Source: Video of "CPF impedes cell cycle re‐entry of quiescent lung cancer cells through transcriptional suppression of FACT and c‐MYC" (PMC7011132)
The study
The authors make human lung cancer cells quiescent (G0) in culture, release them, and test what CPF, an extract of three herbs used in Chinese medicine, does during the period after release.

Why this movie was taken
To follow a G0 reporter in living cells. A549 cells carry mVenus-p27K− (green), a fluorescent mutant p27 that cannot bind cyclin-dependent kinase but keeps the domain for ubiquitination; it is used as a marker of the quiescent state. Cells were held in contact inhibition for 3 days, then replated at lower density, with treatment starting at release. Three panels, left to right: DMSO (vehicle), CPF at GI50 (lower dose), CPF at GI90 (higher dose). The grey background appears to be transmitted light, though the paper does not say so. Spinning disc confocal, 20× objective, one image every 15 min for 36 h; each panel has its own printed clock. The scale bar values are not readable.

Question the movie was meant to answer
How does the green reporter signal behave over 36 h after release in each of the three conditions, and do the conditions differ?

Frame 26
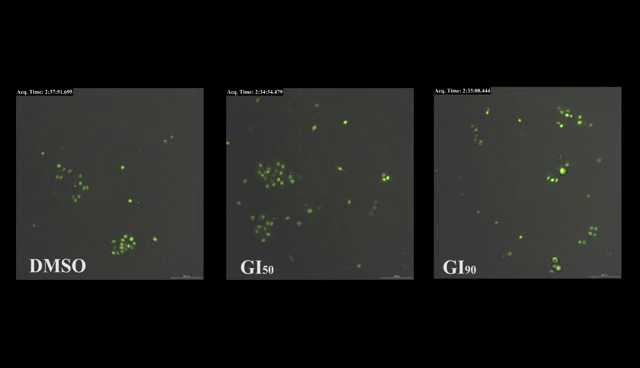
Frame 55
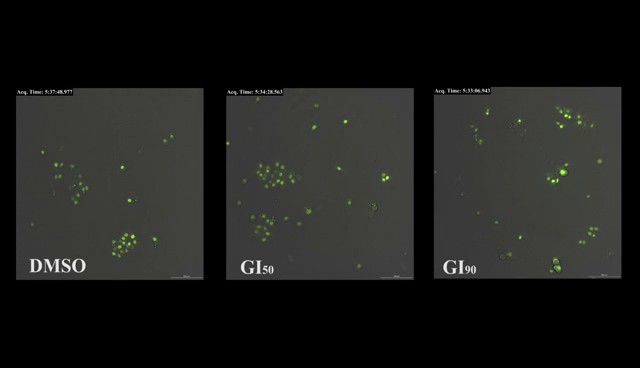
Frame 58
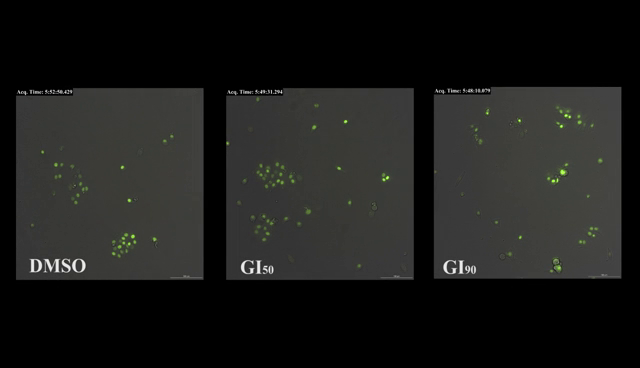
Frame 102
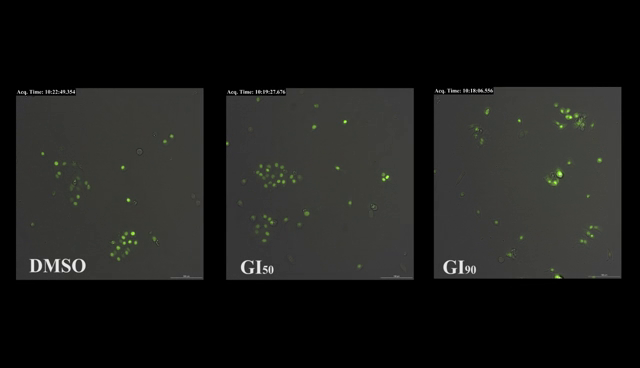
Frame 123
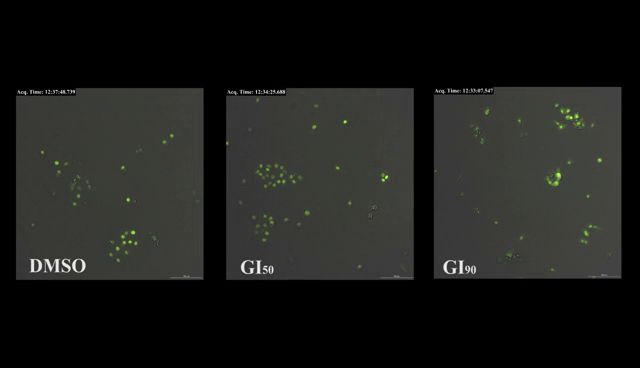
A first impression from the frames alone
At the higher dose a nearly reporter-negative cell turns positive while its bright neighbour dims. Seen: the lower of the two is a pale outline early, becomes visibly labelled from about 15-17 h, and brightens to the end. Its compact bright neighbour fades between about 12 and 15 h and then levels off. Established: reporter increase needs synthesis to exceed destruction. Inference: CPF does not merely preserve old reporter; it may push an initially low, perhaps cycling, cell into a p27-high state, or block proteolysis. The opposite change next door argues against illumination drift or uniform extract autofluorescence.

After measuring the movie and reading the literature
One pale drug-treated cell turns green without dividing
In the higher-dose panel one of five pale objects brightened about tenfold, starting at about 17 hours as its outline contracted and a neighbouring fragment closed on it, and it did so without dividing, but the movie cannot tell new G0 reporter from the natural green fluorescence of a compound in the herbal extract.

The cause cannot be decided here: the needed tests (parental A549 with CPF, spectral separation, a nuclear marker, endogenous p27) cannot be run on a one-colour merged movie. What can be checked is whether a pale cell brightens, and it does.

The lower of two isolated GI90 neighbours is a faint green outline for 16 h. Its signal stays at 182 +/- 36 units, leaves that baseline for good at 17.6 h and reaches about 1590. It does not divide in any of 77 distinct acquisitions between frames 16 and 199. Blank patches stay flat. This is a strong event in one cell: of five pale GI90 objects one rises at least 5-fold and two at least 2-fold; in GI50 it is one and two of three; in DMSO none of three. These are small, hand-picked numbers.

The first report needs two corrections. The bright neighbour dims from about 7 h, halves by 17 h and partly recovers. And the rise begins as the outline contracts and a particle, beside the cell since about 5 h, closes on it. The particle carries too little light to explain the later growth.

Net reporter accumulation is my leading reading, at about 40%. A GI50 cell also goes from pale to compact green without dividing in 83 acquisitions. CPF lowers SKP2 and holds p27 up, berberine does similarly in liver cells, and this reporter is known to accumulate in cells entering G0 after mitosis, as DMSO daughters do here. Against it, p27 under CPF does not exceed its quiescent level, and by flow the GI90 peak lies below that of quiescent cells.

Berberine fluorescence is the main rival, about 30%. CPF is rich in Coptis compounds, berberine is green at 488/530 nm, GI90 total green doubles while GI50 and DMSO fall, and no parental+CPF control is shown. But the broadening I first took as support also occurs in 4 of 5 DMSO cells, and the target's own core fraction does not change. Particle uptake or contraction gets 15%.

The opposite change next door argues against drift and uniform staining, not against cell-specific dye uptake. That the cell was cycling, or that proteolysis was blocked, is untested. The paper's text reports retention; Figure 2C prints the pair without comment. The nearest paper opened, PMC8703172, shows the same reporter rising after division; only the no-division case under CPF is new.

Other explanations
1) Coptis alkaloid (berberine) fluorescence in a contracting, stressed cell: about 30%. For: 43 of 63 CPF compounds come from Coptis; berberine is imaged green at 488/530 nm and accumulates in mitochondria; the movie's filter set is not stated. Target core fraction is 0.27-0.39 and half-max area 16 px, against 0.46-0.51 and 8 px in a late DMSO daughter. Core fraction falls in 11 of 14 lasting isolated GI90 cells (median 0.43 to 0.37), 8 of 16 in GI50. Total green doubles in GI90 (18004 to 37039), falls in GI50 (15301 to 11518) and DMSO (12666 to 4704). No parental+CPF control is plotted.
Against: core fraction also falls in 4 of 5 DMSO cells, with no extract (0.48 to 0.43), so that measure is not specific. The target's own core fraction does not change (0.30 to 0.32). A GI50 nucleus also has a 16-px half-max area. 3 of 5 pale GI90 objects rise less than 2-fold. Reported uptake takes up to an hour, not a 17 h delay.
2) Contraction, stacking or uptake of the neighbouring particle: about 15%. For: timing. Against: the particle region held about 40-100 units, the cell gains about 1400 and rises for 18 h. It could explain the onset step only.
3) Focus or cell-height change, drift, compression: about 8%. Outline visible beforehand and backgrounds flat, but z was not measured.
4) Other death- or stress-related autofluorescence: about 7%. No death seen by 36 h.

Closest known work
Nearest: PMC8703172 (opened by passages). mVenus-p27K- in PC3 cells rises after mitosis and continues to accumulate in cells entering G0. Same reporter and rise. Left as new here: one GI90 cell (and one GI50 cell) brightening with no division seen, under CPF, with the identity of the signal unproven.
PMC7011132 (source, opened): same cells and field; population retention only.
PMC5855549 (opened by passages): berberine raises p27 and lowers Skp2 in Huh-7/HepG2; blots, no live reporter.
PMC6487271 (opened by passages): berberine is green at 488/530 nm and accumulates in HepG2 mitochondria; no p27 reporter.
PMC3488973 (opened by passages): Coptis extract and berberine on A549; no mVenus or single-cell imaging in the passages read.
PMC8490506 (search opening only): endogenous p27-EGFP in melanoma cells.

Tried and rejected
Hue as a test of reporter versus alkaloid: uninformative, a display-coloured merge in which R and G rise together. Uniform autofluorescence: against, 3 of 5 pale GI90 objects rise less than 2-fold. Core fraction as an alkaloid test: went against specificity, since 4 of 5 DMSO cells also fall and the target does not change. Automated tracking switched cells in crowded areas, so the GI50 edge cell was remeasured with a drifting fixed aperture and the pale objects with fixed discs. Debris as sole cause: too little signal. My first version ranked alkaloid first; the division check and the DMSO core fractions moved it second. Literature searches found no paper on berberine confounding a green reporter.

